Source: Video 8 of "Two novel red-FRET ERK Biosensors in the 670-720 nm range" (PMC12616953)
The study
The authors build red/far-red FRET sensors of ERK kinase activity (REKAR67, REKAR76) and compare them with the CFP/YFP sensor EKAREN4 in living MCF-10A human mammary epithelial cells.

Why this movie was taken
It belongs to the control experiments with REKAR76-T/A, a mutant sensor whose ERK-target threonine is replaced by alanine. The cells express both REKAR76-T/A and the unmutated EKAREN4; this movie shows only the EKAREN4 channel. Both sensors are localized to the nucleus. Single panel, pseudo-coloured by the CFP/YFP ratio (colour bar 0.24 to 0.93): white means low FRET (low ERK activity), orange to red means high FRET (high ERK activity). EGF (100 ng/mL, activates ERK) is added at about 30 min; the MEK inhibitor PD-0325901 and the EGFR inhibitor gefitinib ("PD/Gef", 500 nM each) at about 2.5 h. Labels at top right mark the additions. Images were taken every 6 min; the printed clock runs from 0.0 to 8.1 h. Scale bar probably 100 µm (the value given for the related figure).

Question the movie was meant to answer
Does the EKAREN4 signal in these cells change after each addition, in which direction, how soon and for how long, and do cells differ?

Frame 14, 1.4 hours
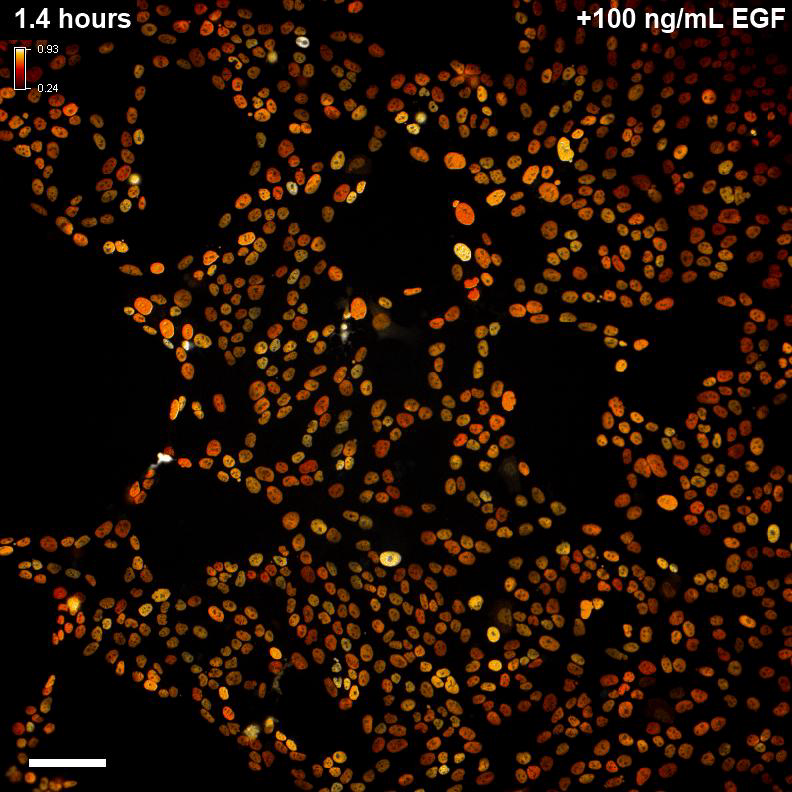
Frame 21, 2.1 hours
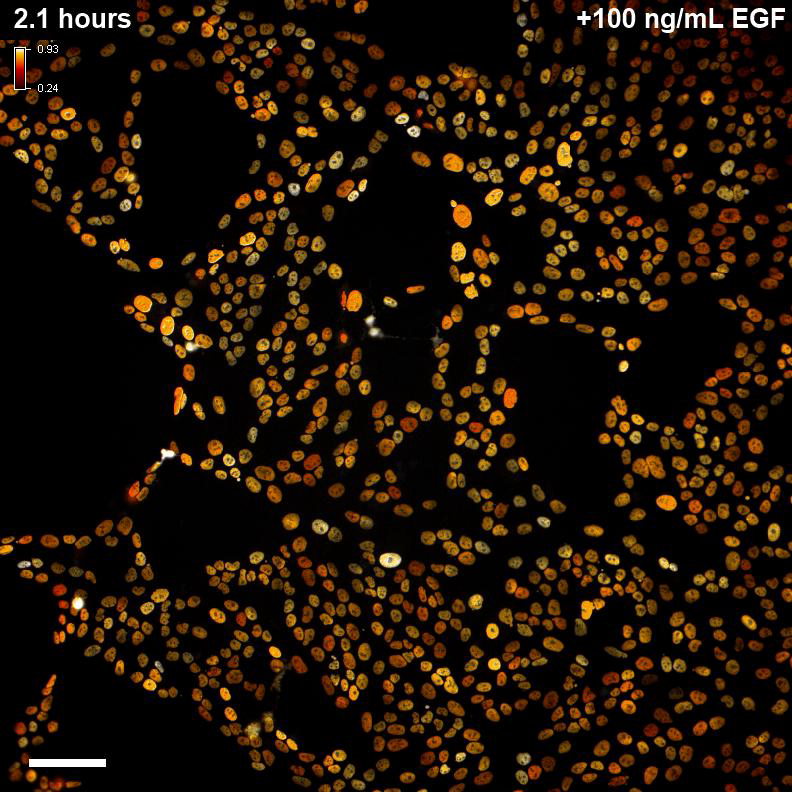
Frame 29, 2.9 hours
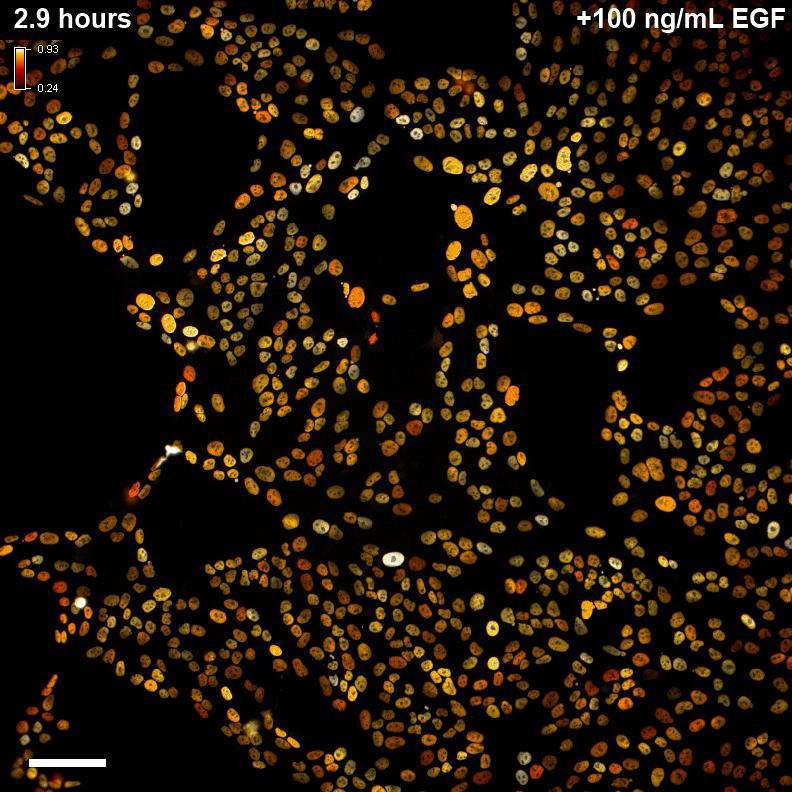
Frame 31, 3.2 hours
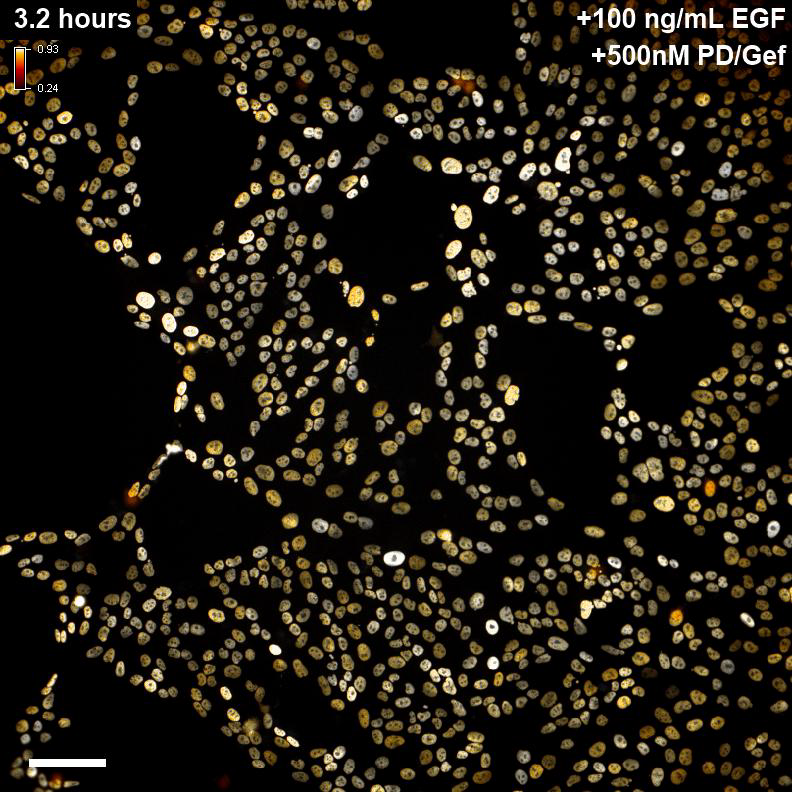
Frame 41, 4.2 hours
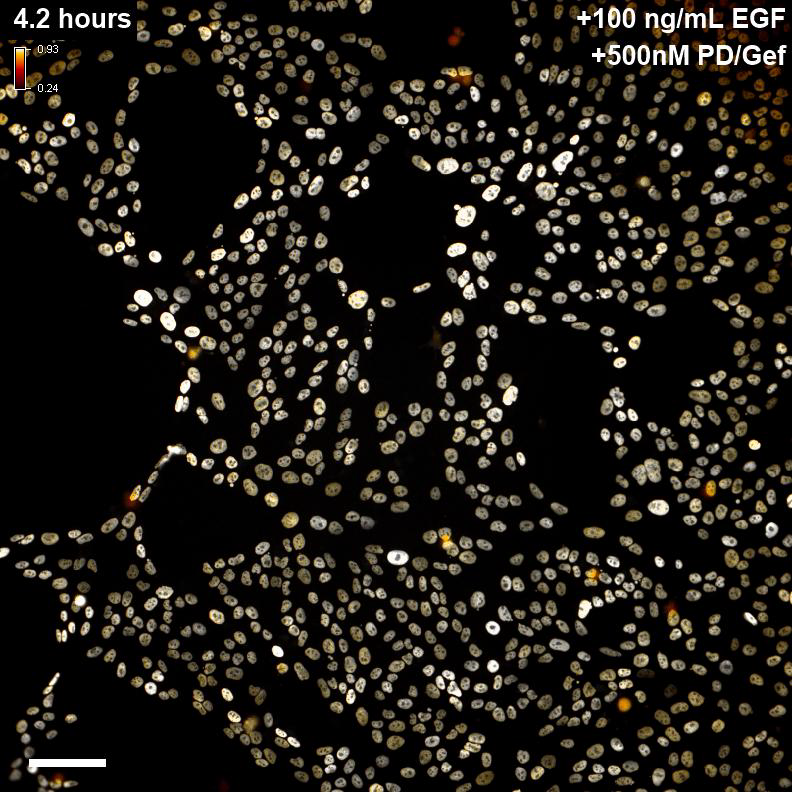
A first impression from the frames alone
Daughter nuclei raise EKAREN4 FRET about 0.3 to 0.4 h after splitting, with a similar delay under EGF and under MEK/EGFR block. Seen: under EGF, one pair splits near 1.2 h and is high by 1.5 to 1.6 h; the central-gap pair splits at 2.1 h and is high by 2.5 h. Under PD/Gef, splits near 4.8, 5.0, 6.5 and 7.5 h are followed by high daughters near 5.2, 5.4, 6.8 and 7.8 to 7.9 h. Followed pairs later fade after roughly an hour. Inference: a delay and duration that ignore EGFR/MEK input look like a timer set by mitotic exit. Early-G1 CDK activity, another proline-directed kinase, MEK-independent residual ERK, or sensor concentration in small re-formed nuclei could produce it. If real, ERK-sensor users would misread it as an early-G1 ERK pulse.

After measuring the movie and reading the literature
ERK sensor flares in some newborn daughter nuclei
In 17 of 31 divisions filmed while the pathway upstream of ERK was chemically blocked, the newly formed daughter nuclei showed a flare of the ERK sensor that began about 17 minutes after the cell split and lasted about 0.4 to 1.2 hours; which kinase, if any, causes it was not tested.

What was not tested comes first: no experiment here identifies a kinase, and the claim that the delay is the same under EGF rests on four divisions with scattered delays, two overlapping drug arrival.

What is seen is a delayed flare in some newborn nuclei. I converted the pseudo-colour to a brightness-independent index and aligned divisions to the first frame with two bodies. Metaphase cells are yellow-orange, whiten at anaphase, and in a subset both daughters then turn orange and later whiten. Under PD/Gef this happened in 17 of 31 divisions: 9 of 18 in this movie, 7 of 10 in Video 4, 1 of 3 in Video 6. The same detector fired in 28 of 2,736 windows of non-dividing nuclei, about 1%. Half-rise is 17 min after separation (range 14-23 min) and half-width 0.4-1.2 h in the 13 with recorded recovery. Fourteen of 31 did not meet the criterion, so the first reader's general statement must be narrowed. Sisters agree (r=0.96 in 13 responder pairs), and later divisions flare more (within-movie permutation p about 0.008), though neither large movie is significant alone.

The paper's controls bear on cause. In the same responders, REKAR76-T/A, which lacks the ERK-target threonine, changes by a median -0.02 (n=8); unmutated REKAR76 in another field changes by -0.14 (n=6; p=0.013). The contrast survives haze subtraction, neighbour correction and restriction to bright nuclei (p=0.008-0.013). Against it: one field per sensor, a small shift, a poorly resolved recovery, one dim T/A pair at -0.20, and greater dimming of the unmutated nuclei. I put real phosphorylation at about 65%, split between residual ERK and another kinase, and an artefact at 30%. Plain leftover CDK1 is disfavoured because the index returns to white first, though only 10 of 17 flares exceed the metaphase level.

The source paper shows means, undated traces and bar plots in Figs 1-3 and S1, none aligned to division; it says EKAREN4's CDK response is nearly eliminated. The nearest paper opened, PMC7615346, reports CDK1-driven, MEK-independent Erk-KTR signal and mitotic erasure. What is left as new is the sister-matched, post-anaphase EKAREN4 flare under inhibitors in these fields. The EKAREN4 origin paper could not be read, so this is a new case of a known kind.

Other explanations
Shares add to 100% with the two forms of the best explanation: residual/rebounding ERK 30%, other proline-directed kinase 35%, artefact without phosphorylation 30%, other 5%.
Residual ERK: for, larger flares later in the drug (within-movie p about 0.008); against, neighbouring nuclei stay white, and 3 late divisions (6.6, 7.0, 7.2 h) do not flare while one at 4.5 h does. Time in drug is confounded with cell-cycle stage at drug addition.
Other kinase (early-G1 CDK2, p38, JNK or leftover CDK1): for, the source text says EKAREN4 only 'nearly' loses its CDK1 response, and metaphase cells are orange. Against plain leftover CDK1: s returns to white at anaphase before the flare, and 10 of 17 flares exceed the metaphase level, though 7 do not.
CFP/YFP-only artefact (pH, bleed-through, re-import, shape): for, the weak REKAR76 shift and the one-field-each comparison. Against, equally small bright pairs do not flare, neither brightness (rho 0.25, p=0.19) nor area (opposite signs in two movies) predicts amplitude, and T/A and unmutated partners differ.
Clipping giving a false early white and so a false delay: clipped pixels removed; clip fraction at the white point is at most 0.16 in the 9 main responders (0.00 in 3). Judged minor.
Timer set by mitotic exit: the drug-phase timing is consistent; independence from EGFR/MEK input was not tested.

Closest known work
Nearest opened: PMC7615346 (passages): Erk-KTR has MEK-independent, CDK1-driven signal in early zebrafish, and Erk signalling is erased at mitosis and resumes. Same: an ERK reporter misreads around division. Differs: translocation reporter, embryo, no flare after division under MEK block in the passages read.
PMC8175085 (passages): endothelial daughters diverge in Erk about 21 min after cytokinesis in 14 divisions; same timescale, but asymmetric and without inhibitor.
PMC9167624 (passages): Drosophila ERK-nKTR drops on cytokinesis, 3 cells.
PMC10257726 (one passage): EKAREV daughters in mouse ES cells not synchronised, unlike the sister match here.
PMC12706509 (EKAREN5-gl): search words hit only references.
PMC12616953 (source, opened): see above.
Left as new: in these 31 divisions, a sister-matched EKAREN4 flare after anaphase under MEK/EGFR inhibitors, mirrored weakly by unmutated REKAR76 and not by REKAR76-T/A. The original EKAREN4/5 paper and Pokrass 2020 did not come up in the open collection and were not read, so a prior report is possible.

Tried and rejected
First segmentation run returned nothing and was replaced. Division calling by object splitting gave mostly false pairs (248, then 237 candidates) and was replaced by visual choice plus a smooth-metaphase-blob detector, checked in montages. Choice used shape, not later colour, in a check, but a check-15 candidates were viewed in colour, so some selection bias is possible. One daughter kept in main 3, main 6 and Video 4 event 19; main 1 dropped; seven blobs without a pair dropped, including main (275,70) at about 1.4 h, a visible division. Divisions at frames 6-9 not used for the EGF delay because EGF reddens every nucleus. Withdrawn from my first draft: 'all-or-weak' and 'size fixed by the mother' (not tested), and 'does not need EGFR/MEK activity' (residual ERK not excluded). Weak EKAREN4 pairs also drift in the T/A sensor (rho -0.76, n=15), an effect of dim nuclei in haze; so the comparison was repeated with haze subtraction, neighbour correction and bright nuclei only. Few or no divisions between about frames 23 and 41 in this movie: not pursued.

